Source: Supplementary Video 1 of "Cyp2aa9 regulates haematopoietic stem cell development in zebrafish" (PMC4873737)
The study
The authors inject zebrafish embryos with a morpholino against cyp2aa9, a cytochrome P450 gene, or with a mismatched control morpholino (conMO), and ask whether the gene has a role in forming haematopoietic stem cells (HSCs).

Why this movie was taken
It is the control (conMO) half of a pair with a cyp2aa9 morpholino movie. Live Tg(cmyb:GFP, kdrl:mCherryRas) embryo: green is cmyb:GFP, used by the authors to mark HSCs; red is kdrl:mCherryRas, marking blood vessels. One panel, lateral view, anterior left, dorsal up, of the trunk region including the dorsal aorta. White arrowheads are the authors' marks on cells of interest. Confocal z-stacks were taken every 10 min with a 20x water objective at 28.5 °C, from 26 to 30 hours post fertilization (4 h); no clock is printed. Scale bar 50 µm.

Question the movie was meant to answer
Over these four hours, where are the green cells relative to the red vessel walls, how many are there, and do their position, shape or number change?

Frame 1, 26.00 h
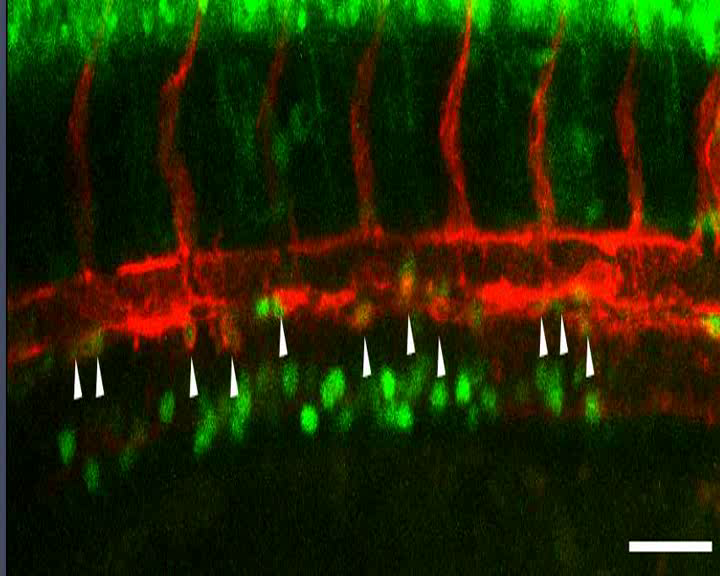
Haemogenic endothelium in the floor of the dorsal aorta is at an early stage of producing blood stem cells. In other zebrafish work, some floor cells switch on blood genes such as cmyb, then from about 30 h onward bend out of the wall, round up and leave into the space between aorta and vein, a process called endothelial-to-haematopoietic transition. The membrane-targeted kdrl reporter outlines the aortic roof and floor and the intersegmental vessels climbing from it between the somites.

Eleven arrowheads mark cells at or just under the floor. Most have weak cmyb:GFP overlapping kdrl, and one is a GFP-containing cell ringed by mCherry membrane, as expected of endothelium that has begun the blood programme but is still vascular. A brighter pair sits in a gap in the floor signal. Overlap in a projected stack could also come from neighbours at different depths.

cmyb:GFP alone does not identify a stem cell: the neural tube is intensely labelled, and the bright oval cells further ventral, around vein level, lack clear kdrl. Those are possibly pronephric multiciliated cells or other blood progenitors. This control sets the normal number and behaviour of floor cells, against which losing cyp2aa9 can be judged; one frame cannot yet show emergence.

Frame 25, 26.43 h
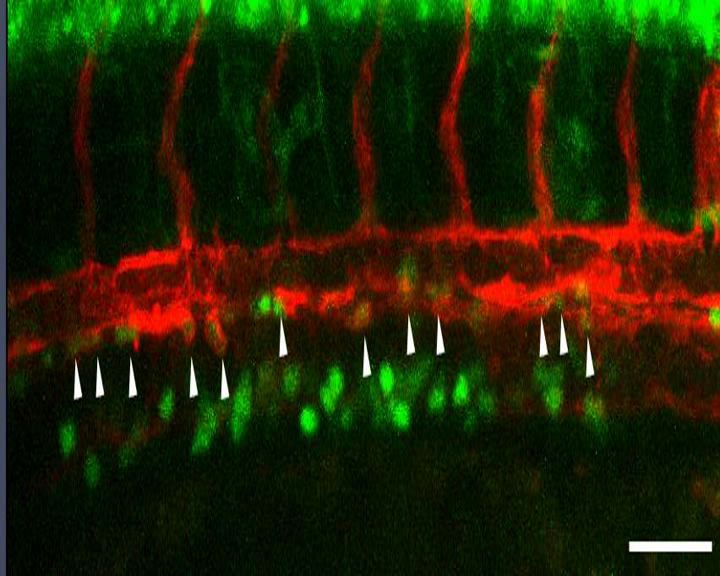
The haemogenic floor is still holding its cmyb:GFP cells in or against the aortic wall, and no cell has clearly left it. The floor gains one marked cell, bringing the total to twelve: a weakly GFP-positive cell has become visible under the anterior floor. It could be endothelium whose reporter has just become detectable. However, the anterior mCherry wall changed appearance in the same step, so a small shift in imaged depth could also have revealed it.

About 50 µm posterior to it, beyond a ringed neighbour, a marked cell now shows as a slender mCherry-outlined loop hanging from the floor, with GFP inside. It may be bending out of the wall, though its link to the earlier, blurrier profile there is uncertain. In mid-trunk, a ringed profile has faded, and the mark now points to weak GFP slightly higher in the floor.

The brighter pair stays at its gap, and the ventral GFP cells barely move, so they are not being carried by blood flow.

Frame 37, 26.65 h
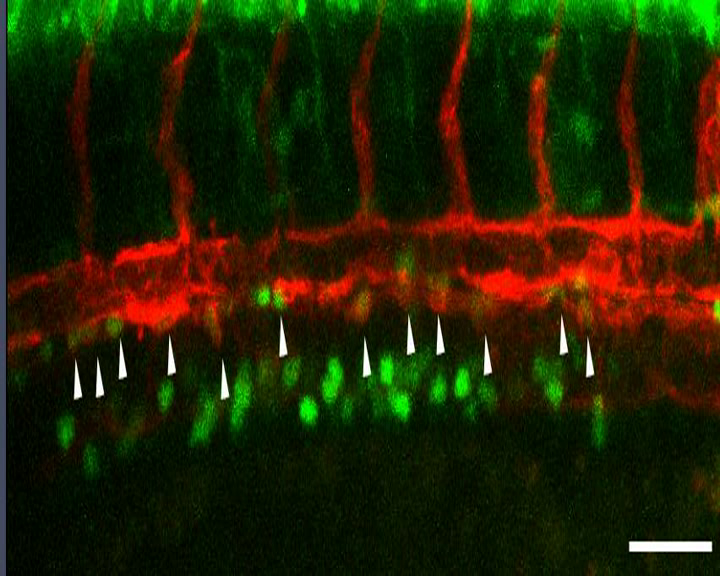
The haemogenic floor still keeps its GFP-positive cells against the aorta, with small rearrangements in one early step and then no further change. Twelve cells remain marked, but not all are the same ones. A faint GFP/kdrl-overlapping cell under the mid-trunk floor, already dimly present before, is now marked, while one of two neighbouring posterior cells loses its mark although weak GFP persists there. The steady total therefore doesn't show that the same twelve cells were followed.

Near the anterior end, a marked cell now looks rounder, about 6 µm further anterior along the floor. It may be loosening from its neighbours, but its contact with the wall is unresolved. The slender loop behind it is dimmer and less defined, which weakens my suggestion that it was bending out; a change in sampled depth fits as well.

The brighter pair stays in its gap. Most ventral cells hold position, though the posterior-most now appears longer and reaches further ventrally, perhaps by stretching or because another cell entered the imaged depth.

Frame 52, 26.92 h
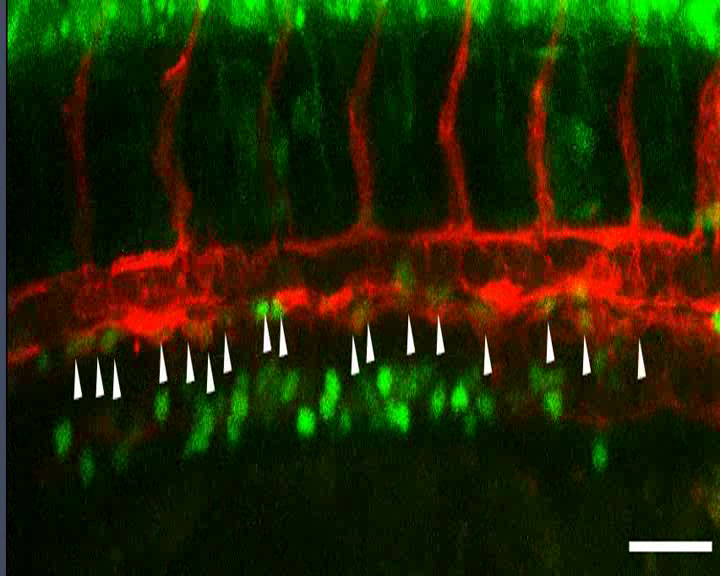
The aortic floor keeps its GFP-positive cells, and none has clearly left. In the first of two stacks the anterior member of the bright pair lies about 10 µm below its gap as an elongated, two-lobed profile; in the second the pair sits side by side again. The vessels and ventral cells, even far from the pair, change with it and then go partly back toward their 26.65 h arrangement. A tilt, a change in depth or stacks shown out of time order could do this, so a stretched cell is visible but its retraction is not shown.

Marked cells rise from twelve to seventeen, nearly all in one step. GFP accumulates too gradually for this to be five cells switching on cmyb at once, and the bright pair's second, newly marked member was already visible. Weak cells under the anterior floor may include genuine additions.

The slender anterior loop is gone, and that stretch now holds broader, GFP/kdrl-overlapping profiles close to the wall. The posterior-most ventral cell is compact again but lies about 25 µm further ventral than at the start, below the vein wall, so its lengthening was a step in migration, probably by a motile blood cell. The other ventral cells largely keep their arrangement.

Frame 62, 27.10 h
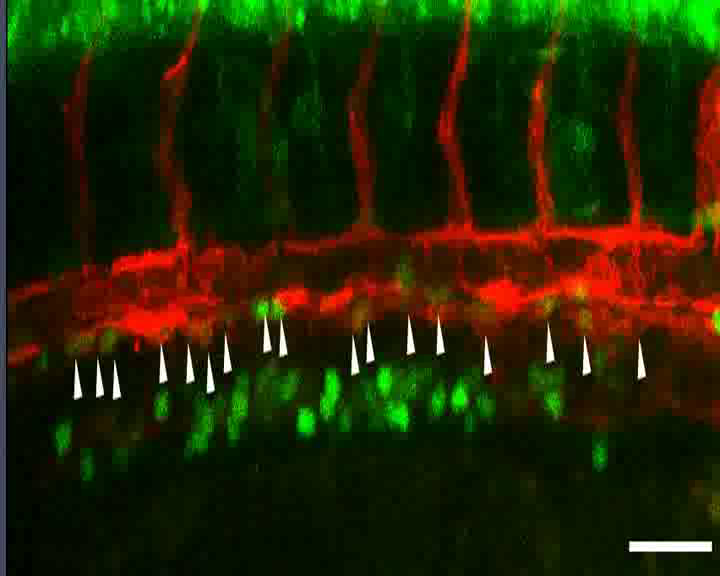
The haemogenic floor shows no resolvable change over this interval. All seventeen marks keep their places in or just under the aortic wall, the bright pair still sits side by side in its gap, and the posterior marked cells still combine weak cmyb:GFP with kdrl signal. No cell has rounded up and separated from the floor, and none has newly appeared. The ventral GFP cells also keep their arrangement.

This stillness says little about how fast the cells move, because the frames look like a single stack held on screen, and the softer vessel edges and fainter vein outline come from video compression. It does mean that the pair's side-by-side position and the higher count of marked cells rest on essentially one time point. Whether the pair is stably anchored, or the weak anterior cells are truly raising cmyb expression, needs the next distinct stack.

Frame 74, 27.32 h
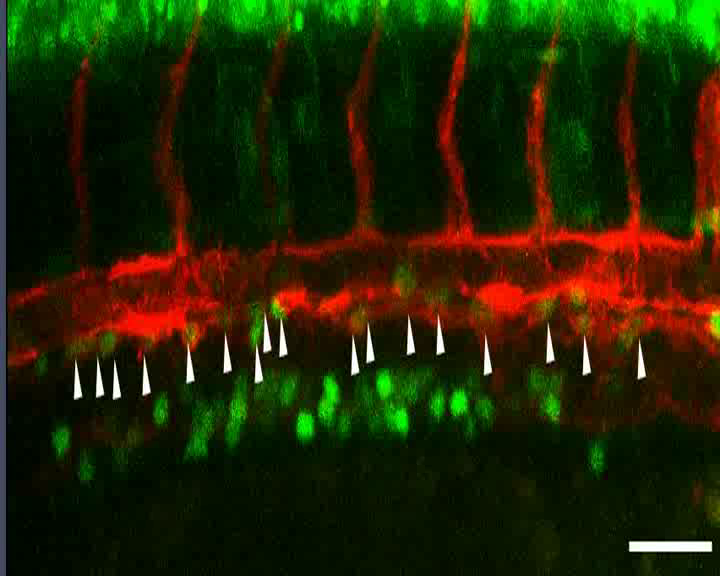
The anterior member of the bright pair again appears stretched below the aortic wall. Its cmyb:GFP forms a dimmer, slender profile roughly 30 µm long, running from floor level into the space beneath, while its partner stays against the kdrl-labelled edge. The whole field, including vessels and ventral cells far from the pair, now closely resembles the stack with the earlier dip. The two views may therefore be neighbouring moments of one extension shown out of order, rather than two separate cycles. A second cell lying beneath the first, or sampling at another depth, could also give the picture. The upper end still reaches the floor, so exit is not shown.

Seventeen marks remain, but a new one points to this profile's lower end while a weak anterior cell loses its mark, so recruitment isn't demonstrated. Nearby, a GFP cell bulging under the anterior floor now has a clearer mCherry rim, suggesting it keeps its endothelial membrane label. The ventral cells largely hold position, arguing against whole-tissue drift.

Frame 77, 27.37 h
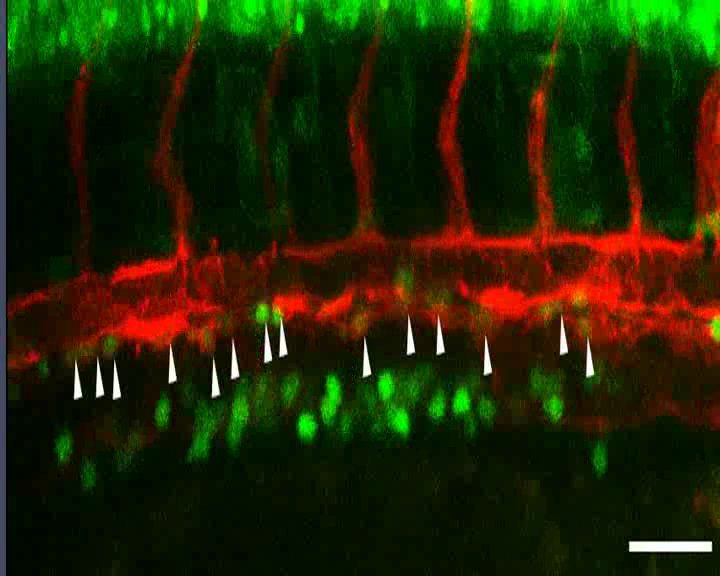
The anterior cell of the bright pair appears back in the floor gap, but this stack probably belongs to an earlier moment, so it does not show a recoil. The pair is compact and side by side, the anterior body about 10 µm across, with no GFP-positive cell directly beneath. Vessels and ventral cells throughout the field have also gone back, to an arrangement close to that at 26.65 h. A weakly GFP-positive cell beneath the posterior wall likewise lies between its 26.65 h position and its later, more posterior ones. Tissue far from the pair should not rewind together when one cell contracts; stacks shown out of order explain it best, though tilt is possible. The simplest reading is that the cell stayed compact and stretched only once.

Under the anterior floor, the mCherry-rimmed cell is replaced by a dimmer profile about 10 µm further posterior, which also fits an earlier view of a cell moving anteriorly along the wall. Marks fall from seventeen to fourteen, but several return to their 26.65 h places, so this is not cell loss.

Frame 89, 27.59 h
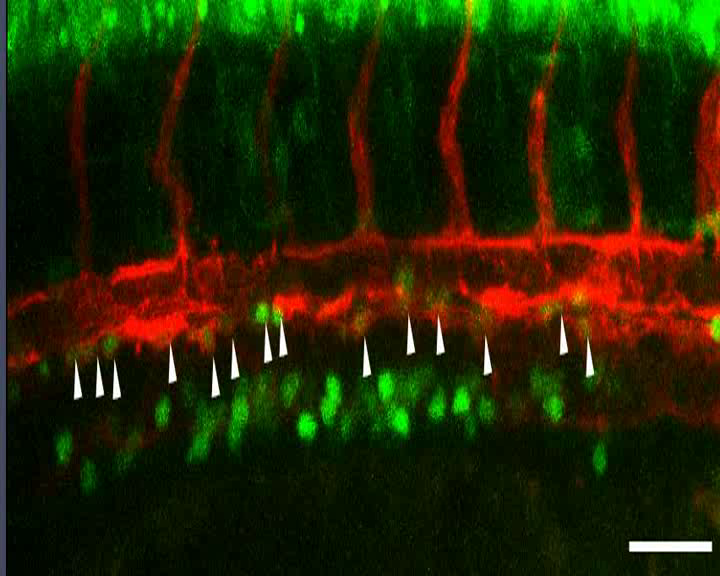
The haemogenic floor shows no resolvable change over this interval. The bright pair stays side by side in its gap, with the anterior cell compact and its partner against the kdrl-labelled edge. The other twelve marked cells keep their places and their weak cmyb:GFP in or just under the wall. No cell rounds up and separates, none newly appears, and the ventral GFP cells keep their arrangement.

As in the earlier still stretch, this is probably one stack held on screen, with the slightly crisper texture coming from video compression, so it isn't evidence that the cells paused. Because the whole tissue in this stack resembles that at 26.65 h, the compact pair here probably shows the state before stretching and cannot be used as evidence of recoil. The next distinct stack can test whether the tissue continues from here or from the stacks in which the cell was extended.

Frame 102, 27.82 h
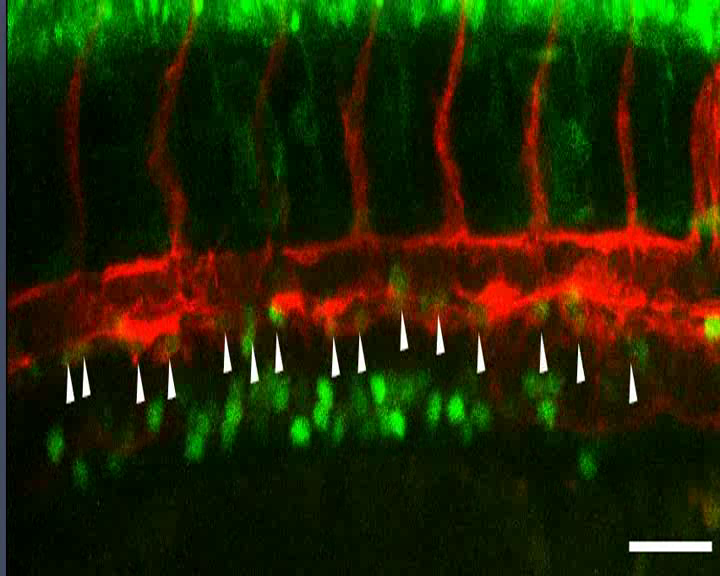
The anterior cell of the bright pair is extended below the floor gap, and the cmyb:GFP-labelled floor still shows no completed exit. Its dimmer, roughly 30 µm profile persists across two distinct stacks, while its partner stays against the kdrl-labelled edge and the distance between them nearly doubles. Vessels and ventral cells continue from the stack with the first dip near 26.8 h, not from the compact one just before. One sustained extension, with some stacks shown out of order, therefore explains the alternation better than repeated cycles. The upper end still meets floor level. At 48 hpf, cells leaving the aortic floor put out large extensions into the space beneath long before release (PMC6105311), so this may be early exploratory behaviour by a still-attached cell.

Further posterior, a marked cell against the floor looks rounder, but keeps its contact. A weak GFP cell without clear kdrl lies beneath the posterior wall, where marks at 27.1 and 27.3 h also pointed; it probably moved posteriorly there, and no frame shows it leaving the floor. Marks rise from fourteen to fifteen, but anterior marks disappear or shift, so this isn't net recruitment.

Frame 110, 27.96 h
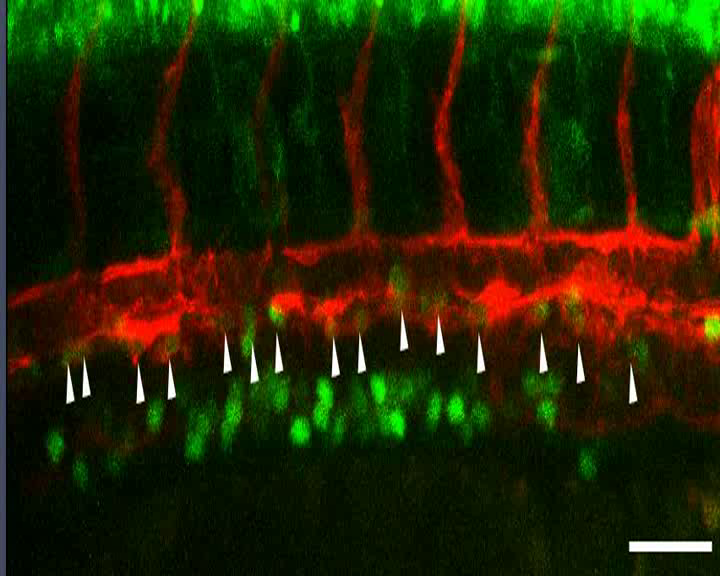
The haemogenic floor shows no resolvable change over this interval. The anterior cell of the bright pair stays extended below its gap, with its upper end still at floor level and its partner against the kdrl-labelled edge. All fifteen marked cells keep their places, including the weak GFP cell beneath the posterior wall, and the ventral cells keep their arrangement. No cell rounds up and separates.

As in earlier still stretches, this is probably one stack held on screen, so it does not show that the extension is stable or that the posterior cell has settled outside the wall.

One mid-trunk cell deserves watching: its oval, weakly GFP-positive body projects from the floor toward the aortic lumen, with kdrl signal at its base. In other zebrafish work, emerging cells mostly leave away from the lumen, so this is probably a floor cell bulging inward or a side-wall cell seen in projection, rather than an exit.

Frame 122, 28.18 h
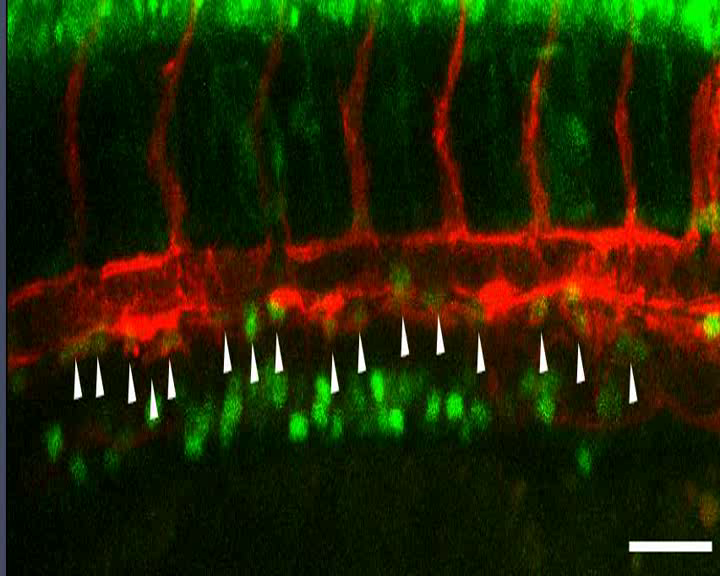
The anterior cell of the bright pair has partly retracted toward the floor gap, so its extension has not yet ended in exit. In one step its dim, roughly 30 µm profile becomes a brighter oval about 25 µm long, its lower end now higher while its partner holds the kdrl-labelled edge. It stops short of the compact round form seen earlier. This fits graded shortening of a tethered cell, though a change in sampled depth remains possible.

The mid-trunk cell projecting toward the lumen persists in this apparently new stack, so it is probably a resident wall cell rather than one in transit.

Beneath the posterior wall, the marked weak GFP cell looks broader and dimmer, and a diffuse GFP profile appears near vein level. A cell could have migrated or entered the imaged depth; no departure from the floor links the two. Marks rise from fifteen to sixteen, but the added anterior one points to no distinct GFP cell, so recruitment isn't shown.

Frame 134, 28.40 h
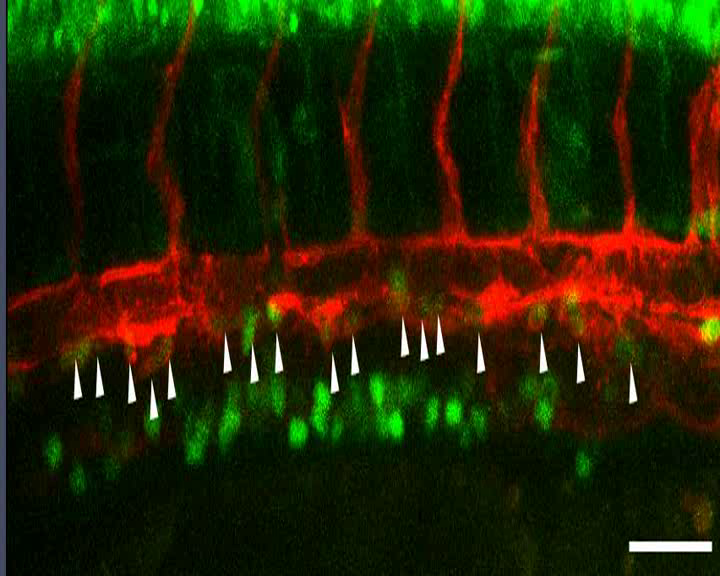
The anterior cell of the bright pair stays stretched below the aortic floor instead of finishing its retraction. In one step it becomes slimmer and dimmer, about 30 µm long, with its upper end still near floor level and its partner against the kdrl-labelled edge. Much of its small descent is shared with neighbouring tissue, so recoil has stalled and exit is not shown.

Under the anterior floor, a weak GFP cell now sits in a clearer mCherry-rimmed pocket hanging from the wall. Because a GFP/kdrl-overlapping body has been there in each stack since 27.7 h, this is probably one endothelial cell progressively bulging outward, although projection could exaggerate its descent.

The diffuse GFP profile near vein level has disappeared while the weak GFP cell beneath the posterior wall is compact again, which weakens the idea of migration between them and favours a change in imaged depth. The mid-trunk cell projecting toward the lumen remains, supporting wall residence. Marks rise to seventeen, the new one in an already weakly GFP-positive mid-trunk stretch, so neither division nor new cmyb expression is demonstrated.

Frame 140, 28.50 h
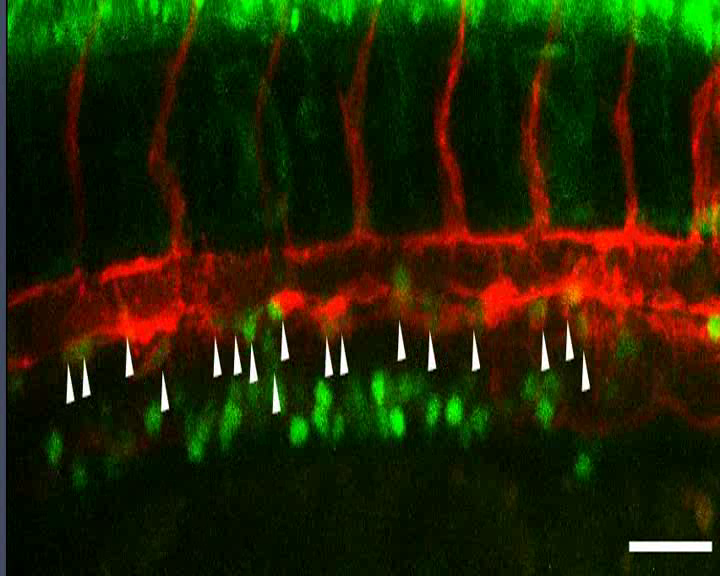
The anterior cell of the bright pair has drawn back toward the aortic floor, so its long extension is shortening without exit. In one step its slim, roughly 30 µm profile becomes a broader, brighter body just over 20 µm long, while its partner stays against the kdrl-labelled edge. The stall I described was brief, and graded recoil of a tethered cell gains some support.

Beneath the partner, a weak, elongated cmyb:GFP profile without clear kdrl is now marked between the floor and the ventral cells. It may be a cell that has left the wall, but faint signal was already there and no detachment was seen; a ventral cell reaching dorsally or a change in sampled depth would fit too.

Under the anterior floor, the rimmed GFP/kdrl-overlapping body lies about 5 µm further from the aortic roof, so it may be moving outward. Marks stay at seventeen with different membership: the weak GFP cell beneath the posterior wall persists unmarked, while a nearby double profile gains a second mark, without visible division. The mid-trunk cell projecting toward the lumen remains in place.

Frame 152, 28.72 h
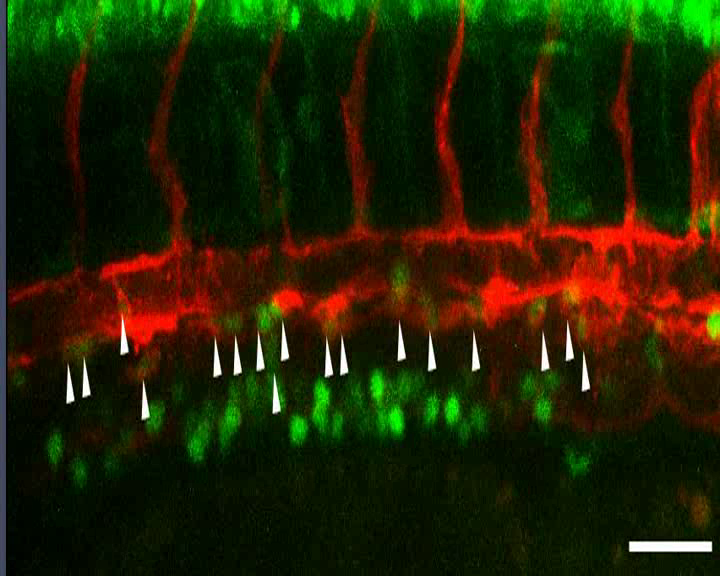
The anterior cell of the bright pair has returned to the aortic floor beside its partner, so its extension ends without exit. In one step its cmyb:GFP profile moves about 10 µm toward the partner and becomes a compact, rounder body against the kdrl-labelled edge. This is its first return that the surrounding tissue does not contradict, after more than an hour stretched, and it favours a tethered cell that can recoil, though sampling depth remains a caveat. The weak profile beneath the partner persists, so it is not simply that cell's extension.

The rimmed body under the anterior floor advances further, becoming a smaller GFP/kdrl-overlapping profile about 10 µm anterior and 10 µm further from the aortic roof. Its steady outward path makes it the better exit candidate: probably endothelium loosening from the wall. Weak kdrl signal still bridges it to the floor, so detachment is not resolved.

Seventeen marks remain, without evidence of recruitment. The unmarked GFP cell beneath the posterior wall is replaced by an elongated profile about 17 µm further posterior, and the posterior-most ventral cell becomes irregular; both could be motile blood progenitors.

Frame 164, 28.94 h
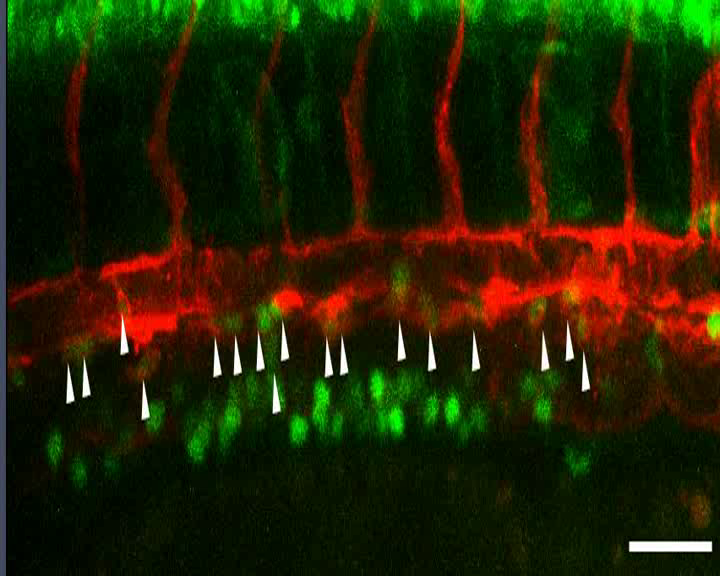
The haemogenic floor shows no resolvable change over this interval. The anterior cell of the bright pair stays compact beside its partner, and the weak cmyb:GFP profile beneath them remains between the floor and the ventral cells. The small GFP/kdrl-overlapping profile under the anterior floor, my better exit candidate, neither separates further nor rejoins the wall. All seventeen marked cells and the ventral cells keep their places.

As in earlier still stretches, this is probably one stack held on screen, so the return to the gap and the candidate's latest step outward each still rest on about one sampled time point.

Among the posterior marked cells, one still shows GFP inside an mCherry-outlined ring against the floor, as expected of endothelium that has begun the blood programme while keeping its vascular membrane label. The mid-trunk cell still projects toward the lumen, with kdrl overlap only in its lower part, which fits a base held in the wall.

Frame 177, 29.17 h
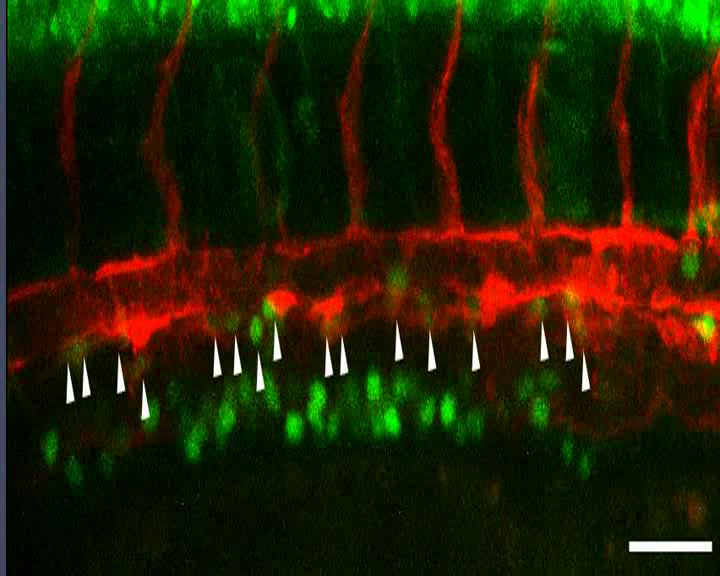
The anterior cell of the bright pair has reached below the aortic floor a second time and now looks closest to separating. It first stretches from its compact shape into a profile roughly 30 µm long, its top still beside its partner. In the latest stack it is a brighter oval about 17 µm long, just under the floor, with a narrow dim boundary from the partner at the wall. A tethered cell may be pulling in its lower end, or its upper attachment may be loosening; a thin link could go undetected, so exit isn't shown.

The candidate under the anterior floor keeps its GFP/kdrl overlap and its distance below the wall in both new stacks, so it is a lasting body rather than a momentary view, though still not clearly detached.

The posterior-most ventral cell I called irregular is now two smaller bodies across two stacks: possibly division, or overlapping cells moving apart. The elongated GFP cell beneath the posterior wall vanishes as another appears across the aorta, then nearer its roof, perhaps a motile blood cell. Marks fall to sixteen, without evidence of cell loss.

